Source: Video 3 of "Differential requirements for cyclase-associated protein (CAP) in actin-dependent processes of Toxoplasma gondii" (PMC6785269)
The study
The authors delete CAP, a predicted regulator of actin, in the intracellular parasite Toxoplasma gondii (RH strain tachyzoites). They put back either the full gene or versions that make only a long or only a short form of the protein, and test processes thought to depend on actin.

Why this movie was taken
It is one of a set of four live recordings, one per parasite line, made under the same treatment. This one is the ∆CAP shortCAP line: CAP is deleted and only the short form, which starts at the second methionine (position 37), is expressed. Parasites were grown for 30 h in human foreskin fibroblasts and imaged at 37°C on a Nikon Ti-E microscope. Red is presumably mCherry, which this line expresses; the host cells are not labelled. BIPPO (50 µM), a phosphodiesterase inhibitor that raises parasite calcium and is used to induce egress from the host cell, was added at 0 s. Single panel, one image every 1.8 s; printed clock runs from 0 to about 119 s. Scale bar 10 µm.

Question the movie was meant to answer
How do parasites with only short CAP behave after BIPPO is added, and how do their positions change over time?

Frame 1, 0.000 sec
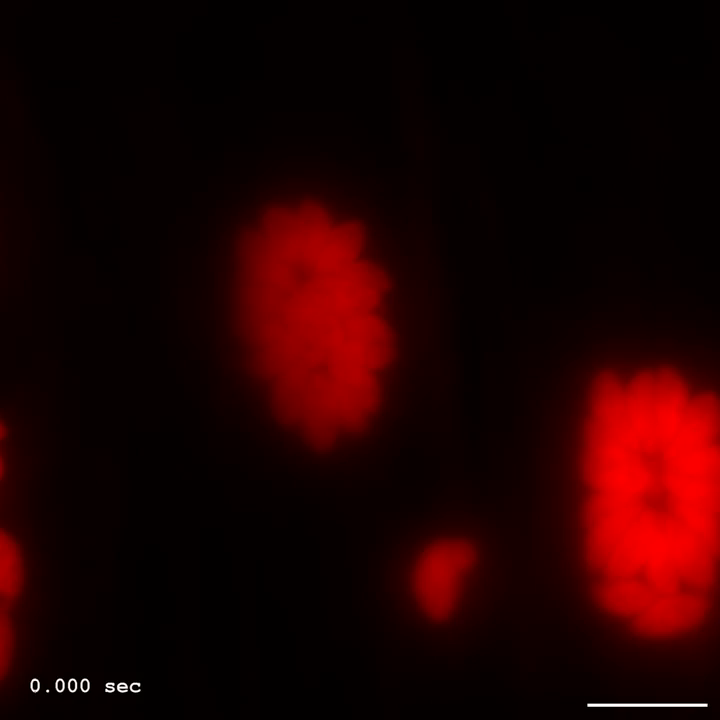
Toxoplasma tachyzoites live inside a fibroblast in a membrane-bound parasitophorous vacuole, where they divide repeatedly. Sister parasites typically form a rosette, with basal ends meeting at a residual body and apical ends pointing outward. An actin network links them.

To leave, parasites raise cGMP and calcium, secrete micronemes (including a perforin that damages the vacuole membrane) and start gliding by actin-myosin motility. BIPPO forces this by blocking cGMP breakdown. CAP binds actin monomers in other organisms and probably helps recycle them for filament assembly. These parasites have only short CAP, so the test is whether it can support rapid, coordinated motility and dispersal.

At drug addition, the parasites are still intracellular and at rest. Two large vacuoles, each roughly 20 µm long, hold many tightly packed, mCherry-filled parasites. Their tapered ends form a scalloped rim, and in the brighter vacuole they radiate from a dim centre, probably the residual body or a gap between basal ends. This rosette-like order suggests that short CAP supports at least some vacuole organisation. A small group nearby holds perhaps one or two parasites, and others lie at the field edge. Brightness differences between vacuoles may reflect expression or focus. The host and vacuole membranes are unlabelled, so their integrity must be inferred from parasite positions.

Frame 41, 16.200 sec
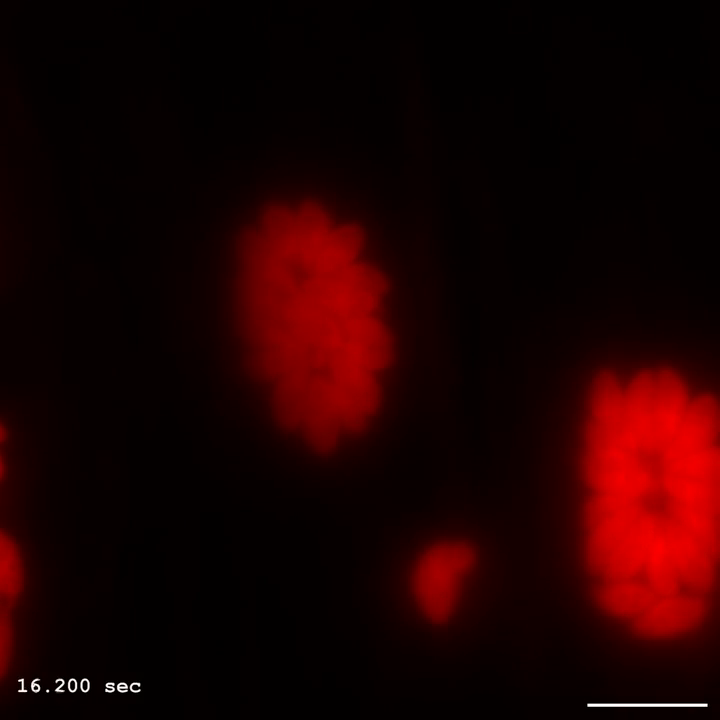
The parasites remain in the lag between drug addition and movement. Over these 16 s none glides, rotates or leaves. Both large vacuoles keep their outline, the tapered ends stay in place around the rim, and the brighter rosette is still arranged around its dim centre. The small neighbouring group also holds its position.

This stillness doesn't mean the parasites are inactive. BIPPO has to reach them through the host cell and let cGMP build up. In other work, cGMP then activates protein kinase G, which drives calcium release and microneme secretion before gliding begins. Those steps are probably under way, but a cytosolic mCherry fill can't report them. A pause this short therefore can't yet be blamed on short CAP.

The individual parasites look slightly better separated in the brighter vacuole, but their positions are unchanged and the signal has dimmed a little, so bleaching or focus explains this better than loosening of the rosette.

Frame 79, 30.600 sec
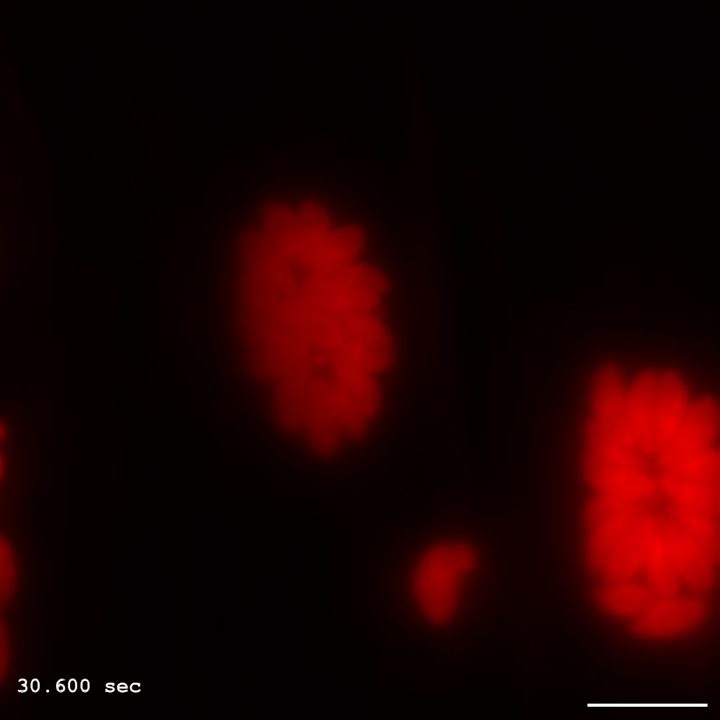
The parasites are still held in their vacuoles 30 s into BIPPO, but the first stirrings may be starting. In the brighter vacuole, one parasite at the upper corner now pokes its tapered end about half a micron further beyond its neighbours, while the rest of the rosette keeps its place. A parasite at the opposite field edge draws slightly out of view late in the interval, by a similar distance. Such small, local shifts would fit parasites beginning to extend or push as calcium rises, though passive settling could also produce them. None is gliding yet.

The dimmer vacuole now shows clearer dark gaps inside it. Because its rim hasn't moved, focus is a likelier cause than basal ends pulling apart. These gaps suggest rosette-like order in both large vacuoles, with more than one centre in each, not only the single centre I described in the brighter one.

The lag alone still doesn't separate slow signalling from weak actin-driven motility.

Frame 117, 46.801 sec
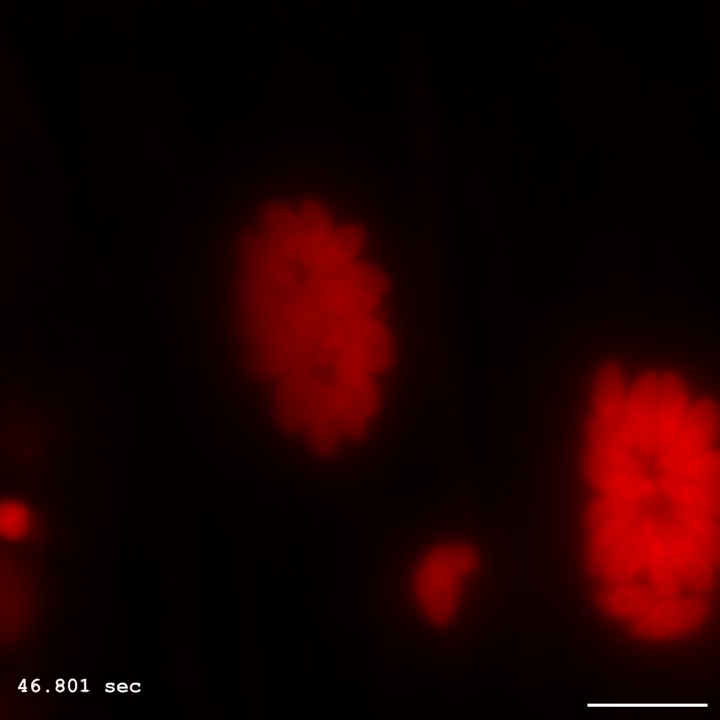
The first parasites have switched to active movement, and they belong to the group at the field edge, opposite the brighter vacuole. From about 32 s these parasites shift and rearrange between frames. Between about 38 and 41 s one pushes several micrometres inward as an elongated body, roughly 1 µm/s, then blurs and fades, probably because it moves out of the focal plane. A compact, bright neighbour stays near the edge, and another blurred body appears beside it by 47 s. This strengthens the earlier hint of active movement there.

The speed fits actin-myosin gliding during egress, so short CAP seems able to support motility in at least some parasites. Vacuole rupture can't be seen, and their origin lies outside the field.

Both large vacuoles keep their rosettes and the small group stays put; the corner parasite protrudes only marginally more. Since all received the same drug, vacuoles probably differ in when signalling crosses threshold or membranes give way.

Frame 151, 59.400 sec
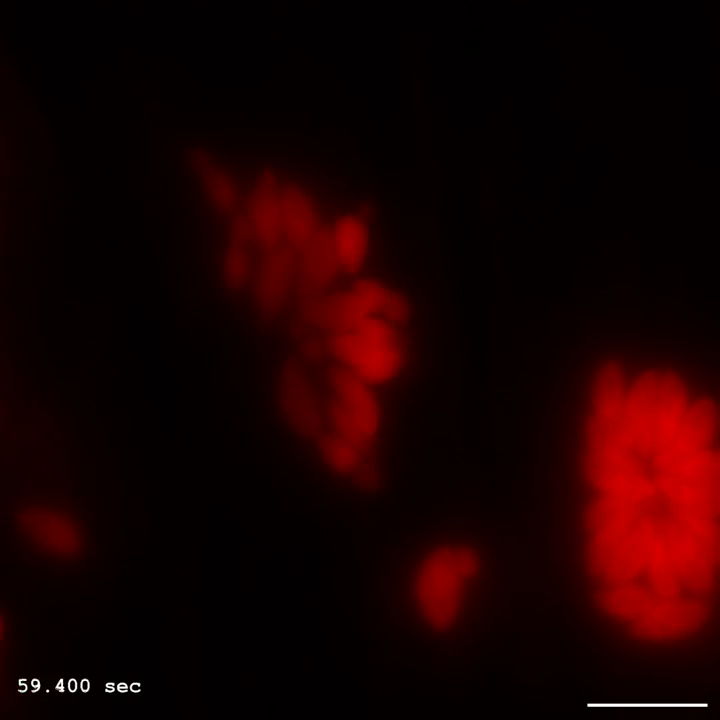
The dimmer vacuole has begun to egress: its parasites, still in a rosette at about 49 s, come apart within roughly 10 s. The side facing the field edge bulges first, already by 50.4 s, and its rim has moved out just over 1 µm by 54 s. By 56 s a slender parasite is emerging there, its tip then advancing at just under 1 µm/s. Others push out at the opposite end and along the far flank, so by 59 s the rosettes have split into loose clumps and single parasites, with dark gaps between them.

Such outward movement in several directions fits each parasite gliding apical-end first, probably breaking its basal link to the residual body as the vacuole membrane fails. Short CAP thus supports rapid, near-synchronous activation within this vacuole. Parasites that brighten have probably come into focus or tilted.

At the field edge, the compact parasite gives way to an elongated body a few micrometres further in. The compact profile shrinks as the elongated one grows out of its side, so this is probably the same parasite tipping over and gliding. The brighter vacuole and small group remain still, so onset is vacuole-specific.

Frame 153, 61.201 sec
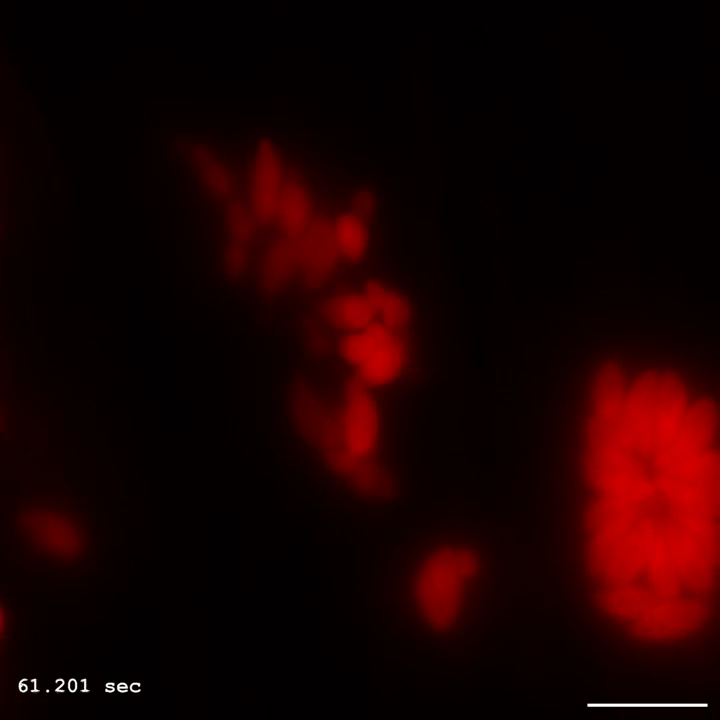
The dimmer vacuole's parasites are dispersing outward, each under its own power. In this single 1.8 s step, a parasite at the far end sharpens into a slender spindle and its tapered tip advances about 2.5 µm, roughly 1.4 µm/s. That is within the range reported for gliding tachyzoites, so short CAP can probably sustain near-normal actin-myosin motility in at least some of them. The slender parasite that emerged first gains only about 1 µm, while those at the opposite end move just over 1 µm the other way. Such differing speeds and opposed directions fit independent gliding better than drift or release of vacuole pressure.

As they leave, a gap opens between the far group and a central knot of about five rounded profiles. These may be parasites seen end-on, still waiting or held by basal contacts, or moving in depth.

The brighter vacuole remains an intact rosette and the small group stays still, so the delay between vacuoles now exceeds 9 s.

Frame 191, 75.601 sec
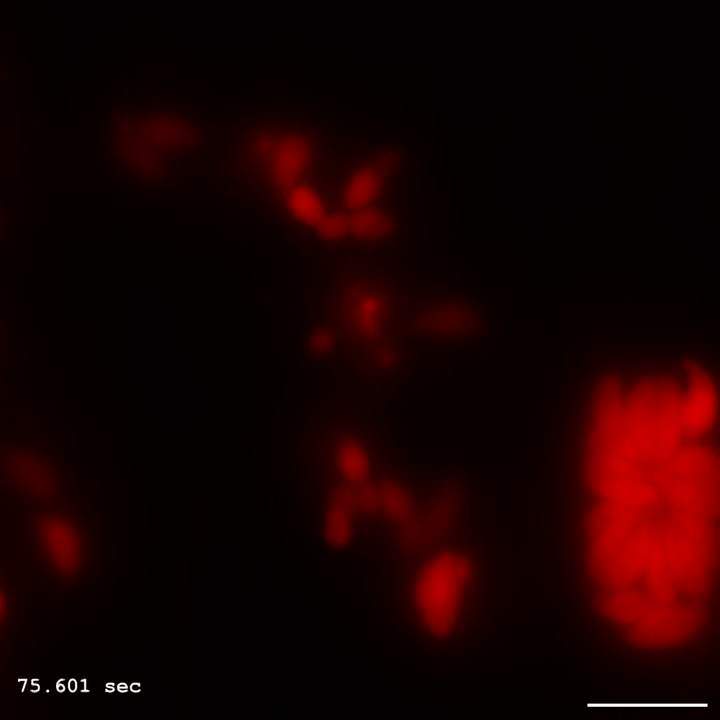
The dimmer vacuole is now largely emptied, and the brighter vacuole is beginning to egress. The central knot shed its first parasite at about 63–65 s and had broken up by 74 s. That first leaver, though blurred, can be followed: it slips out at about 0.6 µm/s, then speeds up to roughly 1.6 µm/s as it curves past the trailing clump toward the small group. A curved track would suit the circular or helical gliding of tachyzoites, and the acceleration fits their bursts of speed (in 3D gel, maxima near 2 µm/s; PMC3906025). A second leaver emerges from about 68 s toward the brighter vacuole and lies about 5 µm from where the knot was. Staggered departure argues that the knot's parasites were waiting, not incapable. The small signals left behind may be residual bodies carrying mCherry, or parasites seen end-on.

Dispersal is uneven: several parasites at the far end remain close together, so not all are gliding freely.

In the brighter vacuole, a parasite at the corner beside the field edge bends and pushes its hooked tip about 3 µm outward from about 70 s, some 20 s after the dimmer vacuole opened. Its siblings still hold the rosette, and the small group hardly moves.

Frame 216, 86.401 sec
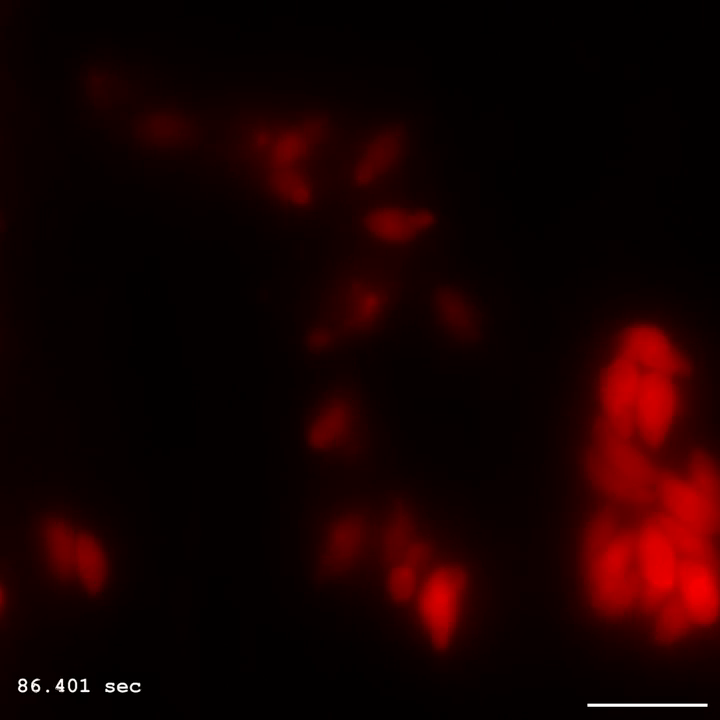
The brighter vacuole has now broken open. Its corner parasite led, bending its tip across its siblings' apical ends while they held the rosette until about 81 s. By 84.6 s its front had become a broad body joined to a shrinking rear by a narrow waist, so it was probably squeezing through a tight opening in the vacuole membrane or host cortex; bending alone could look similar. Its siblings loosened from about 83 s, and by 86 s they had split into two clumps, the leading one about 4 µm beyond the old rim. This collapse, in 4 s or so, comes roughly 30 s after the dimmer vacuole's. Once triggered, parasites with short CAP therefore activate together, so the lag differs between vacuoles more than the response does.

Among parasites from the dimmer vacuole, a slender one leaves the old knot site at about 1.3 µm/s. Another, at the far end, shoots several micrometres outward by 77 s, then shortens to a compact, probably upright profile and stops. Several others barely advance, so motility remains uneven. At the field edge a second parasite glides in at roughly 1 µm/s and draws up alongside the first. The small group's bright parasite has begun to creep, its rear and front each moving forward by about 1 µm.

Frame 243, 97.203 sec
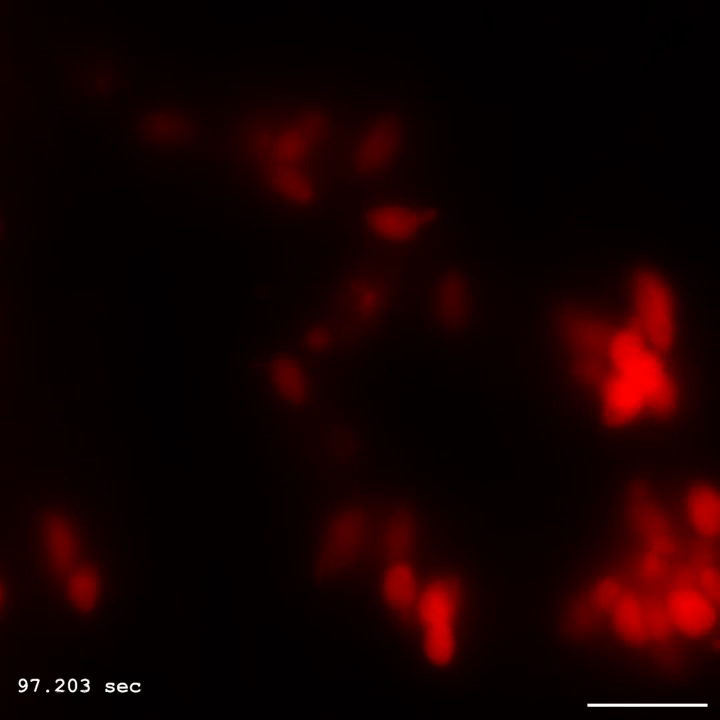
The brighter vacuole's parasites are now separating from one another. The dim parasite bridging the two clumps drew forward into the leading one by 90 s, opening a gap behind it. From about 91 s a parasite extended from that clump's front, its tip now about 4 µm further on, while a blurred sibling emerged sideways. The rear clump splays, with one parasite standing apart. These diverging paths fit individual gliding, though overlapping, brightly stacked bodies show that dispersal is incomplete.

The slender parasite from the dimmer vacuole paused as a compact, probably upright body around 88–90 s, then tipped over and set off back toward the far end, travelling about 5 µm with a peak near 1.4 µm/s before slowing. Short CAP thus seems to permit reorientation and renewed gliding.

The small group's bright parasite keeps pushing: its front gains a further 1.7 µm and a waist forms by 93 s, perhaps where it squeezes through a membrane or host cortex. It moves at well under 0.5 µm/s, slower than the free gliders, as passage through a barrier might require. A stationary parasite with a pinched tip hints that some stall at such barriers; most other early leavers barely move.

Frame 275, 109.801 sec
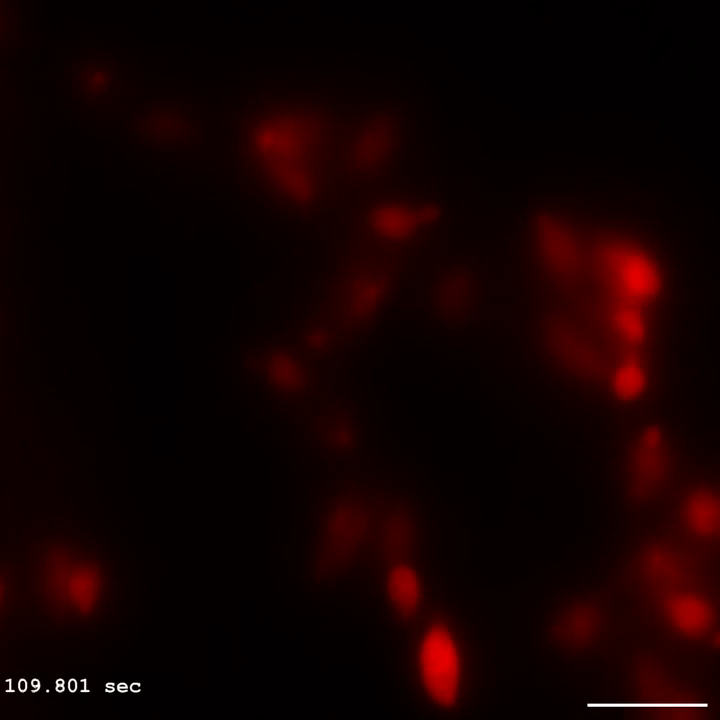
The small group's parasite now completes its squeeze and breaks away. Its rear half draws through the waist by about 102–104 s, leaving a smooth spindle about 3–4 µm ahead, which then slows. The spindle is about the length of one tachyzoite and nothing as bright stays behind, so this group was probably a single, bent parasite. Resolution of the waist as the rear catches up strengthens the idea of a narrow opening, though the barrier remains unseen.

The brighter vacuole's leading clump unstacks into a file of rounded profiles joined by narrow necks by 108 s, perhaps parasites following one exit route or seen end-on. A blurred sibling slides several micrometres away from the file. From the rear clump, one blurred parasite slides out away from the leaders by about 103 s. Another sits until about 104 s, then advances roughly 3–4 µm in under 4 s, about 1 µm/s, toward them. Such stop-and-go motion suggests that short CAP still permits bursts of near-normal actin-myosin gliding.

Most of the dimmer vacuole's parasites remain stalled, including the pinched-tip one. Their general fading probably reflects bleaching or focus. Whether stalling reflects short CAP requires comparison with the other lines.

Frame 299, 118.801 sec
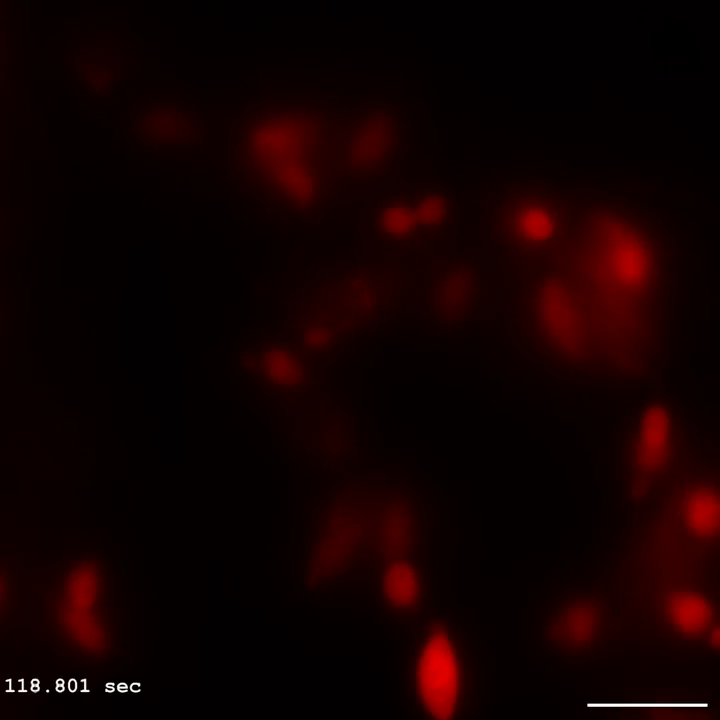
The parasites keep dispersing in short, uneven bursts as the recording ends. The blurred sibling beside the brighter vacuole's leading clump extends its tapered end by 111.6 s, draws its body after it by about 115 s (roughly 2.5 µm in all), then foreshortens to a compact profile, probably tipping upright. A second sibling slides about 2–3 µm past the clump. In the beaded file, the middle profile fades by about 113 s and the rearmost by 117 s, through retraction or a move out of focus, leaving only the front one; whether the file marked a shared exit route remains unresolved. The small group's former occupant now only creeps, gaining just over 1 µm.

The pinched-tip parasite now looks slow rather than stalled: from about 110 s its front lobe swells while its rear shrinks, leaving a two-lobed body. This fits cell contents passing through a narrow opening, though tilt could contribute. The pair at the field edge also rearranges end to end.

By two minutes all the vacuoles in view have opened, so short CAP supports induced egress and intermittent gliding. Many parasites remain within several micrometres of one another; only the companion lines can show whether that limited dispersal is a defect.

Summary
*Toxoplasma* tachyzoites divide inside a parasitophorous vacuole and leave by raising cGMP and calcium, secreting micronemes and gliding by actin-myosin motility. BIPPO forces this programme by blocking cyclic nucleotide breakdown. Only movement is visible here; signalling and membrane rupture are inferred.

For about 30 s the parasites, which have only short CAP, stayed in rosette-like order. Parasites at the field edge moved first, from about 32 s. The dimmer vacuole bulged from 50 s and came apart by 59 s; its central knot shed a first parasite at 63–65 s and had broken up by 74 s. In the brighter vacuole a corner parasite pushed out from 70 s, and its siblings broke formation at 83–86 s. The small group, probably one parasite, crept forward from about 80 s and slid free at 102–104 s.

Individual parasites glided at about 1 µm/s, peaking near 1.6 µm/s, in bursts with pauses. By 119 s the large vacuoles had lost their rosettes, but many parasites lay close together and several from the dimmer vacuole had scarcely moved for 20 s.

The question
After BIPPO, parasites with only short CAP rest, activate vacuole by vacuole, then egress in several directions and disperse unevenly. Rosettes are intact at 0 s; at 46.8 s only the edge group has moved. The dimmer vacuole is scattering at 61.2 s while the brighter one is intact. Both are broken up at 97.2 s, and at 118.8 s many early leavers hold nearly the same positions.

The movie answers clearly how these parasites behave, but only partly how far they disperse, because some blur out of focus or reach the field edge. Short CAP permits induced egress. In the companion movies the first vacuole opens at about 16–18 s with full CAP, about 25 s with long CAP and about 60 s without CAP, so onset here (32–83 s) looks later than with full CAP. With one recording per line and such spread between vacuoles, that is a hint, not a measured defect.

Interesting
1. Neighbouring vacuoles opened about 30 s apart, yet each broke up within several seconds. Siblings may share a trigger, such as synchronised calcium, membrane failure or phosphatidic acid made inside the vacuole (a signal for natural egress; PMC6532924). The timing is clear, the cause uncertain. Test with a calcium reporter and a vacuole-membrane marker across many vacuoles.

2. Several parasites developed waists or two lobes. The small group's parasite drew through its waist; the pinched-tip one changed little until about 110 s, then its rear shrank as its front swelled. They may be squeezing out through host membrane or cortex, or entering another host cell through a moving junction, where constriction is known (PMC6893294). I am moderately sure of constriction, unsure of the barrier. Label host membrane and the junction protein RON4, and image in 3D.

3. Many parasites from the dimmer vacuole stalled after a short glide, leaving small signals at its old site. Stalling could reflect poor actin turnover, weak adhesion or trapping in host remains; the remnants may be residual bodies. But in the full-CAP movie several parasites also hold still over the last 20 s, and a small spot stays where the rosette's centre was, so neither need reflect short CAP. Compare tracks across many vacuoles of each line, using an actin chromobody.

